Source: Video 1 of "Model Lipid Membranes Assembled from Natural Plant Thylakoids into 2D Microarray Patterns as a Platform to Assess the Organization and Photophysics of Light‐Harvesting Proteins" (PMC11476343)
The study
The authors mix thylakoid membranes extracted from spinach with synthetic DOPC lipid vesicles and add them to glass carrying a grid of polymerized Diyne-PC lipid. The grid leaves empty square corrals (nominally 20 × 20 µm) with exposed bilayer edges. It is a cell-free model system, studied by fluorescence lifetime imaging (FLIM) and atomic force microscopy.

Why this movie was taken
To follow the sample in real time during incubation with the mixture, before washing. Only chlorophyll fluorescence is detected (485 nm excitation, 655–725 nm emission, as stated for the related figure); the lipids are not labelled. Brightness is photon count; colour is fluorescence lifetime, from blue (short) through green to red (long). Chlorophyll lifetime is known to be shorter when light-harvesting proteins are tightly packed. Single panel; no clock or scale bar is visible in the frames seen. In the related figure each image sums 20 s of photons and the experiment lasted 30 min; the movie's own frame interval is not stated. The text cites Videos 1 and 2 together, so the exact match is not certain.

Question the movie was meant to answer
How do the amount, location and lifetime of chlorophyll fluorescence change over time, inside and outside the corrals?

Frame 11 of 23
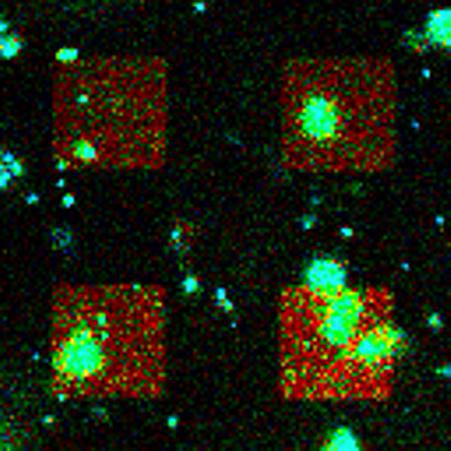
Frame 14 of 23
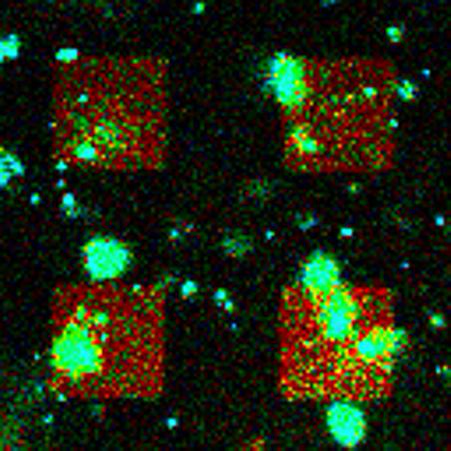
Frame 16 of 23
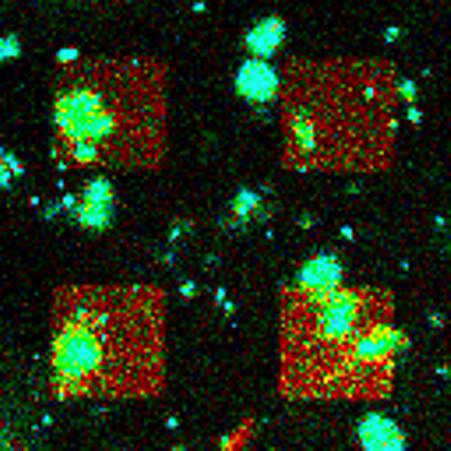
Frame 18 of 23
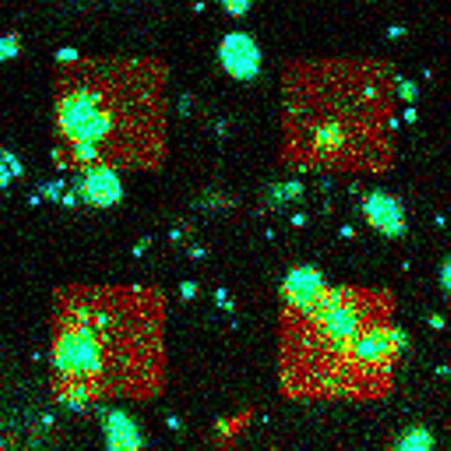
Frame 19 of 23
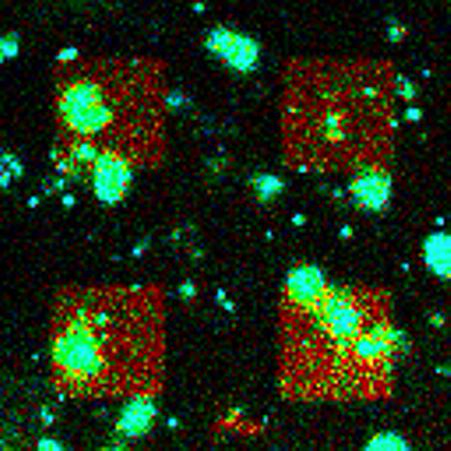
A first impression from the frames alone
The large 'fragments' look like one disc-shaped class, about the size of whole chloroplasts. Seen: most late bodies are smooth-edged and similar in size, roughly 6-8 µm across when scaled to the nominal 20 µm corral. Several switch between oblong and round, and the long axis of the oblong form is close to the diameter of the round form, as for a lens or disc seen at different tilts. Random membrane pieces should vary more in size and outline. Known: leaf chloroplasts are lens-shaped and several µm across. Inference: many bodies may be whole thylakoid systems of broken chloroplasts, or clumps close to that size, rather than fragments. This would explain why they sink, tumble, keep a short lifetime and fail to fuse: their stacked membrane network stays closed on itself. The notes treat them as fragments throughout and do not explain the common size. Focus blur could exaggerate the uniformity.

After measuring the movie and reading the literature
Some large thylakoid lumps are roughly chloroplast-sized
Among the large glowing lumps that settle in this membrane-building experiment, about a quarter to a third are compact and roughly as big as a whole spinach chloroplast, but the lumps as a whole vary in size and shape, and the movie does not show that any is a disc or a chloroplast.

The first reader proposed that the large late bodies are one disc-shaped class the size of chloroplasts. Counting each object once, that is too wide. In Video 1, 33 tracked objects exceed 4 µm at the middle threshold; 16 are compact, 9 are both compact and 6.5–8.5 µm, and 17 are irregular or merged. Other thresholds give 7 of 28 and 7 of 29. The gap between small and large objects, deep when frames are pooled, is shallow and moves with threshold when objects are counted once. Video 2 does not repeat the class: 0 of 8 large objects.

What survives is narrower. Isolated travellers are alike: ten selected off-corral bodies average 6.9 µm with 10% spread, and a fit allowing for the 10-count display ceiling (Fig. 4A) gives 5.7 ± 0.7 µm at half maximum in nine bodies. The selection favours uniformity. Synthetic tests put the fit's error within about 0.7 µm.

The disc claim lacks support. A tilting lens keeps its long axis; here outlines go from 8.0 x 7.3 µm to 9.15 x 5.98 µm at constant area. The clip-corrected fit agrees in direction, but its long-axis trend has p = 0.06, and its shrinking short axis (p = 0.02) would also suit a lens. Smear, an unequal-axis body or deformation remain open.

Chloroplast identity is untested. It needs an envelope stain, unclipped 3D imaging or a filtered preparation. For it: spinach chloroplasts are about 5 µm (established knowledge), and broken ones can keep good shape (PMC8107281, a check, the nearest outside paper opened). Against it: AFM of the extract reaches only 3–4 µm, and in Fig. S7C some pre-wash objects resolve into clusters of bright puncta, though that sample had no free vesicles. Big bodies also look slightly longer-lived than small dots, a difference confounded by clipping. I put whole thylakoid systems at 35% for the compact subset and rounded clumps at 45%. The proposed consequences, sinking and failing to fuse because the network stays closed, were not tested.

The paper calls its extracts heterogeneous, mentions particularly large pieces and randomly sized aggregates, and says out-of-focus particles wash away. Figs 2–5 and S4, S6–S8 show no size distribution of settling bodies. My count agrees with 'heterogeneous'.

Verdict: an ordinary heterogeneous extract with a chloroplast-sized compact minority in one movie; low interest.

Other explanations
1. Compact clumps of small vesicles or fragments, rounded by blur and clipping: about 45% for the compact subset. For: 17 of 33 large objects are irregular or merged and sizes are broad; S7C puncta clusters; the text describes randomly sized aggregates. Against: the isolated travellers are similar in size (CV 10%, a selected set).
2. Size similarity produced mainly by clipping and focus blur: about 15%. For: measured class shifts from 6.5–8.5 to mostly 5.5–7.5 µm as threshold rises; outline area roughly halves between thresholds 60 and 210; bodies above the focal plane cannot be excluded. Against: small dots in the same frames stay 1–2 µm; clip-corrected width stays at 4.5–6.5 µm.
3. Swollen vesicle or lipid-coated particle: about 5%; lipids are unlabelled.
(These three plus 35% for chloroplast remnants concern what the compact subset is.)
Separate question, why shapes change: motion smear in the 20 s exposure (mean axis-to-path angle 33 degrees v 45 random, non-independent; but peak does not fall with aspect ratio), an unequal-axis body, deformation, or a tilting lens. Undecided; the lens fits worst because the long axis grows.

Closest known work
PMC11476343 (source; passages, figures and SI opened): same objects, reported as heterogeneous extracts and aggregates. My object count agrees with that description.
PMC8107281 (passages opened): nearest outside paper. Isolated chloroplasts, spinach included, may be broken yet keep good shape, and autofluorescence alone cannot easily tell. Differs: no pressure disruption, no lipid vesicles or template. It warns that the movie's signal cannot settle intactness.
PMC12425480 (passages opened): isolated spinach chloroplasts can break and re-close; cryo-ET.
PMC4104400 (listed only, not opened).
The original template paper (ref. 17) was not found in the search.
Left as new: only a size count for one movie, showing a compact subset larger than the 3–4 µm given by AFM.

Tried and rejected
- One common size class for all large bodies: rejected by object count, 9 of 33 at T140. My earlier frame-pooled histograms overstated the class and its gap.
- Repeat in Video 2: failed, 0 of 8.
- Disc tilt: not supported; weaker after clip correction.
- First clipped-Poisson fit unstable, discarded; bounded fit used, where the background hit its upper limit in five of 17 fits (bodies B, F, G, H or I depending on rounding are affected less or more; exact cases B f15, F, G, I twice). A simulated FWHM 5 body was read at 4.5.
- Motion smear: undecided.
- Display colour as identity: blue/green 0.64 (23 big sightings) v 0.74 (312 small), p=0.0015, so big bodies look slightly longer-lived, not the same as fragments; confounded by background and clipping.
- True 3D shape, thickness, envelope, grana: not measurable.

